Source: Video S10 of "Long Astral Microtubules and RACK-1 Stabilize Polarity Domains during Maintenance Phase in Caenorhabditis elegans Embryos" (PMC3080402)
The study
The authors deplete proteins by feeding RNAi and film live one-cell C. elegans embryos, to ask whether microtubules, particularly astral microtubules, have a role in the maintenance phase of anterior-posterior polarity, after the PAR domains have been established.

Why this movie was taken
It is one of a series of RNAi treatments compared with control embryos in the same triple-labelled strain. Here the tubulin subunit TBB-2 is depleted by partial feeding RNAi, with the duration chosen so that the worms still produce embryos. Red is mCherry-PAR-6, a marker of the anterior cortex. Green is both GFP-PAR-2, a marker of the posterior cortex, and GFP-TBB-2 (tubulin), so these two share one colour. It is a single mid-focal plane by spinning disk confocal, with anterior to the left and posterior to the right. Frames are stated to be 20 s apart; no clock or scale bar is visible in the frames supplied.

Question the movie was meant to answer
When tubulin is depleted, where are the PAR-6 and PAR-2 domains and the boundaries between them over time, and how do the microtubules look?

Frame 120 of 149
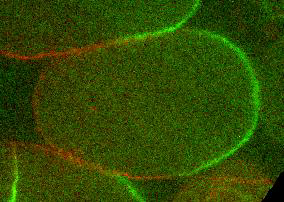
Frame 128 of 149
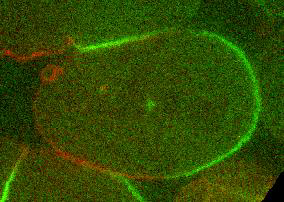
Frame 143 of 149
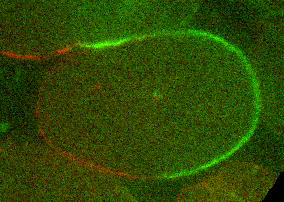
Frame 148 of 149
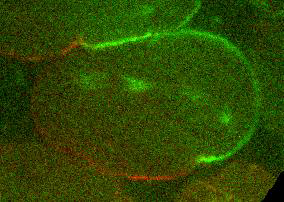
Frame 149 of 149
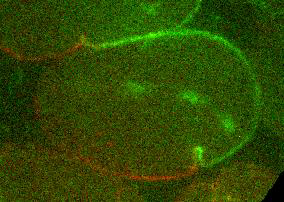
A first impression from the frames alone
Ingression forms exactly at the PAR boundary with PAR-2 compacted at its tip. Seen: between frames 144 and 148 the PAR-2 edge withdraws posteriorly and becomes much brighter than the rest of the cap, while a strong PAR-6 line appears just anterior to it. At frame 149 the same edge folds inward as a PAR-2-lined ingression with PAR-6 at its base. Inference: PAR-6-bearing contractile cortex may flow toward the boundary, compress PAR-2 and buckle the membrane, placing a furrow by polarity as well as by spindle signals. It is one-sided, and the two posterior tubulin bodies lie close by, so a spindle cue is a serious alternative.

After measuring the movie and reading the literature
Polarity border slides, then folds, at late division
In one tubulin-depleted worm egg that had failed to divide the first time, the border between front and back cortical proteins slid backwards near the end of a second mitosis, and in the last two frames the membrane began to fold in at that border; what placed the fold is untested.

First, what is missing: there is one fold, in one embryo, on one flank, in two frames. No myosin or flow tracer, no second tbb-2 embryo and no independent displacement of spindle and border exist here. Cause and mechanism are untested.

What is seen is real. This zygote passed its first mitosis without a fold (frames 60-74) and entered a second in one undivided cytoplasm; tubulin bodies enlarge from frame 145. On the free lower flank the PAR-2 edge withdraws from 174 px of arc (frames 140-141) to 129 at 148. Half of that only reverses an earlier anterior drift; the edge passes its earlier range at 147. PAR-6 follows it. At 148 the edge is pulled inward and at 149 it is a fold with PAR-2 along the tip and PAR-6 at the base.

The first reading needs two corrections. The border was moving, so border and furrow converge; it is not shown that the border chose the site. And the edge does not brighten before folding: polar PAR-2 halves, the edge stays level until 147 and rises 46% only at 148, with inward displacement. Total flank PAR-2 falls, against simple sweeping.

Comparisons cut both ways. The zen-4 movie, which has no furrow, forms a bright PAR-2 edge beside a fading pole, so a bright edge need not be folded membrane. The first zyg-9 furrow forms at the PAR border away from the spindle, but a later one lies entirely in PAR-2 cortex between tubulin bodies: the border is not necessary. At this embryo's own first mitotic exit, PAR-2 left the pole and a border remained without a fold: the border is not sufficient. By eye, furrows match the border in 3 of 5 other movies, two of which (control, rack-1) have spindle and polarity cues in agreement; dnc-2 cannot be scored.

The best account is ordinary: posterior relaxation plus anterior contractility, flow, and ingression at the step. A spindle cue is not excluded. The source paper already proposes polarity-induced furrows at the PAR border in tbb-2 and zyg-9 embryos and discusses flow carrying PAR-2 to the division site; PMC9799973 supplies the mechanism. The paper's legend says tbb-2 embryos failed to furrow; that fits the first mitosis here, while the second shows an ingression beginning, which the paper does not show. Whether it completes is unknown. Faster imaging with myosin, in several tbb-2 embryos followed through a second mitosis, would decide.

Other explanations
1) A spindle or aster cue sets the site and the border is carried there (about 30%). For: tubulin bodies lie close; the border moved before the fold; zyg-9 furrow at frames 94-100 lies within PAR-2-only cortex between two tubulin bodies, so a PAR border is not necessary. Against: by a hand estimate from a check positions, perpendicular bisectors of likely body pairs meet the flank anterior of the fold (x about 140-170 against 197); which bodies pair is unknown, so this is weak. Not excluded.
2) Brightening is doubled or tilted membrane only (about 40% for the brightness alone, independent of the site question). For: the rise appears only at 148 with inward displacement. Against: in 1 of 1 zen-4 movie a bright PAR-2 edge forms with no fold, so doubled membrane is not required in general; this does not prove it here.
3) Passive dent from neighbours or focus change (about 10%). For: crowded field, only 2 frames. Against: directional PAR-6 and PAR-2 changes precede it.
4) Tubulin-GFP rather than PAR-2 at the tip (about 5%). Same colour, not formally excluded; the tip is continuous with the PAR-2 edge.

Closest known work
Nearest opened: PMC3080402 (source) already proposes a polarity-induced furrow at the PAR-6/PAR-2 border in tbb-2 and zyg-9 embryos. Left as new: only that in 1 embryo it occurs at the second mitosis, with the border moving posteriorly first and PAR-2 on the fold tip.
PMC9799973 (opened in passages): nocodazole, posterior spindles or ZYG-9 loss enhance cortical flow and give an ectopic furrow at the boundary of high and low myosin; ECT-2 leaves the posterior cortex even with tubulin strongly depleted. Same mechanism; differs in markers and in anterior-directed flow.
PMC7401816 (opened in passages): polar relaxation by dynein removing myosin II along astral microtubules; no PAR border.
PMC4544045 (abstract only): fly neuroblasts have spindle-dependent and spindle-independent furrow positioning.
Not opened: ref. 45 of the source paper (known only from its Discussion; search a check did not return it) and PMC4700484 (not in the open collection).

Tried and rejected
Whole-embryo contour kymograph: failed on flanks touching neighbours and jumped to tubulin bodies at 147-149; replaced by a fixed flank trace. A check intensities near 0-25 deg were contaminated by tubulin bodies; redone with a fixed cytoplasm patch. Fixed-ellipse profiles of four other movies fitted poorly, with negative values; not used for any claim. Test of PAR-2 conservation as proof of sweeping: came out against (total falls). Steady pre-fold edge brightening: came out against (flat until 147).

